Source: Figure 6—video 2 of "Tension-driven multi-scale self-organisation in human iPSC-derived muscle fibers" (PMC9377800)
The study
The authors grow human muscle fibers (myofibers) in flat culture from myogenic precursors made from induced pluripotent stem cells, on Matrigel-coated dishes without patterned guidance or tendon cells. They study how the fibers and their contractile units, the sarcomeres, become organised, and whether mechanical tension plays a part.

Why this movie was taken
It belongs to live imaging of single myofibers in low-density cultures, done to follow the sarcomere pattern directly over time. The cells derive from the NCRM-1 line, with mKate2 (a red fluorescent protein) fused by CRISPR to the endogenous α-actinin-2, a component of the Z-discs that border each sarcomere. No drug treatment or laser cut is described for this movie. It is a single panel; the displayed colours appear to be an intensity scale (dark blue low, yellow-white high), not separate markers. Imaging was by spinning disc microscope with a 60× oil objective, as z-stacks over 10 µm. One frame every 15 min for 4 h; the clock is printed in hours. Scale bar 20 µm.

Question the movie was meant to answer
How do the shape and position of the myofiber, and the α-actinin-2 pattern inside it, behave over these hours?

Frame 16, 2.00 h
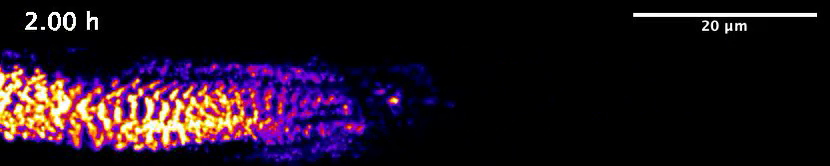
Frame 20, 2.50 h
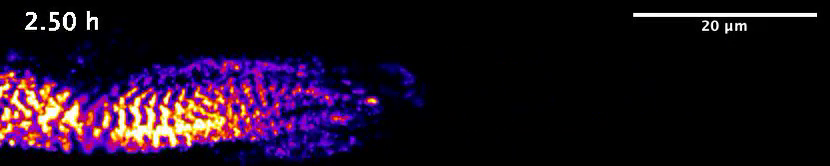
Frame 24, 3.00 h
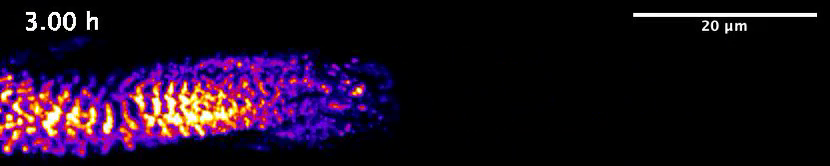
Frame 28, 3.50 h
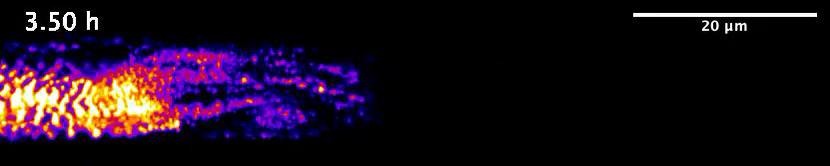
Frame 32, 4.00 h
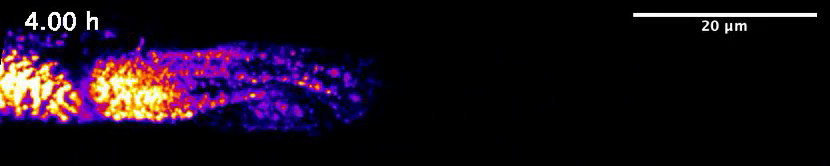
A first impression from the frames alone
The sarcomere array collapses within half an hour, and the break is inside the fiber rather than at the tip. Seen: striations survive about 3 h of shortening. By 3.25 h (frame 26) the fine lattice beyond the dense shaft is lost from its middle. By 3.50 h the distal shaft is a bright granular mass without a clear repeat, and the discs behind it are bent. The mass does not recover its striation by 4.00 h. Total signal hardly changes, so the mass reflects compaction. Inference: slow shortening ends in an abrupt mechanical or calcium-driven failure in a fiber that was not cut. The loss of the terminal lattice comes at least one frame before the shaft collapses, so it may remove the resistance that kept the shaft regular.

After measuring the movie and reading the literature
Retracting muscle fiber parts inside, then loses stripes
In one human muscle fiber whose end had let go of the dish, the striped shaft survived over three hours of shortening, then a gap opened behind its tip and within the next 15 minutes the shaft jumped back into a grainy clump resembling a laser-cut fibril; why it happened was not tested.

This is one fiber and one event, with 17 distinct images 15 minutes apart. No calcium, membrane or force signal was recorded, the raw z-stack is not available, and the paper's two other collapsing fibers are not supplied. The cause is therefore untested.

What is seen. The fiber end withdraws while discs in its distal part close up to about 1.5 um. Stripes in the shaft persist beyond three hours. At 3.25 h a dark gap opens on the axis between shaft and tip: its darkest spot drops from 24-43 units to 4.4. The shaft is still striped. At 3.50 h the shaft end has jumped back 6.5 um, when no other step exceeds 2.2 um; the tip moved 2-3 um. The tip-to-shaft distance, which cannot be changed by stage drift, had shrunk from 37 to 13 um and now grows to 20 um. Striation just behind the shaft end falls from 1.06 to 0.40, inside the range of scrambled controls (0.28-0.80), and does not recover. Signal moves into the clump while the total changes 7%. The first reader's observation is confirmed.

What speaks against a single clean event. Distal striation fades gradually beforehand. A dim neck in the shaft precedes the gap by an hour. Tissue 8-16 um behind the shaft end keeps its stripes until 3.75 h and loses them at 4.00 h. The gap leads the recoil by only one sample.

Comparison. A mature myofibril cut by laser (1 of 1 measured) shows the same void, bent discs and granular mass, its striation falling from 1.50 to 0.39. In the only other long movie a tip withdraws into a granular bulb and the shaft appears to keep stripes, but the measure there is too noisy for a firm negative.

Reading. Internal mechanical failure of a still-pulling bundle is favoured (about 55%). Calcium- or membrane-driven hypercontraction is the main rival and is not excluded. That losing the terminal lattice removed the resistance is plausible but unproven (about 30%).

The source paper already reports this fiber's 'local collapse' and likens it to the laser cut (Fig 6F,G). It plots 0, 2 and 4 h. The local timing, the gap before recoil and the site behind the tip were not found there. Related work covers hypercontraction of detached zebrafish fibers and induced lesions in paced myotubes. New case of a known kind.

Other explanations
A. Calcium- or membrane-driven hypercontraction, the gap being a result of the shaft pulling away (about 28%). For: spacing near 1.5 um beforehand, the early neck, spread of disorder further back by 4.00 h, clot-like mass, possible light damage. Against: gap appears while the shaft is still striped; stripes survive at the left edge at 3.50 h (0.92-0.97, above the null's 0.80). Not excluded.
B. Buckling, tilting or folding, so discs overlap in projection (about 10%, may coexist). For: 10-um z-stacks shown as one plane. Against: void and 6.5-um jump are real displacements. Needs the raw stack; cannot be run.
C. Passive loss of tension leading to disassembly, as the paper's wording suggests (about 5% as sole cause). For: distal striation does fade gradually during retraction. Against: shaft stripes last over 3 h of shortening, and order is lost together with a displacement.
D. Focus, drift, saturation or splicing (<3%). Against: the jump is measured relative to the tip, total signal changes 7%, dim clump margins are granular too. Saturation could hide faint stripes in the core.

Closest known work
Nearest: PMC9377800 (source; opened): collapse after detachment (n=3) and after laser cut. Left as new: timing, gap-before-recoil order and a site behind the tip, in 1 fiber. 
PMC6858319 (opened): lama2-deficient zebrafish fibers detach rapidly, hypercontract with intact sarcolemma; over half of 40 traced fibers survived and most survivors reattached. Same detachment and hypercontraction; no sarcomere-scale sequence in the passages read. 
PMC4726327 (opened): live formation of sarcomere lesions in electrically paced C2C12 myotubes; myofibril damage live in culture, but induced, focal and progressive, without shaft recoil. 
PMC11081514 (opened): bruno1 mutant fly flight muscles tear and detach, myosin-dependent; counted in fixed tissue. 
PMC5399620 (opened): recoil after laser cut in fly abdominal muscle; no spontaneous rupture in passages read. 
PMC11221683 (abstract only, not opened): filamin protects myofibrils from contractile damage.

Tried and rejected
Corrected: my draft said the collapsed shaft lies below scrambled controls; that used two scrambles. With 210, it lies within the null or at its low edge. Same null means the left-edge windows at early times (many 0.6-0.9) and much of Fig 6 video 1 are not clearly striped by this measure. Corrected: tip 'nearly still' is 2-3 um movement during the event, about 1 um in most neighbouring intervals. Filled-outline hole area uninformative. First tip detection caught the scale-bar label; masked and redone. Disc-by-disc tracking not attempted: displacements between samples exceed disc spacing. Apparent spacing rise at 10-18 um before collapse (1.57 to 1.78-1.87 um) not claimed: different discs enter the window and spreads overlap. Periods inside the clump ignored (few strips).

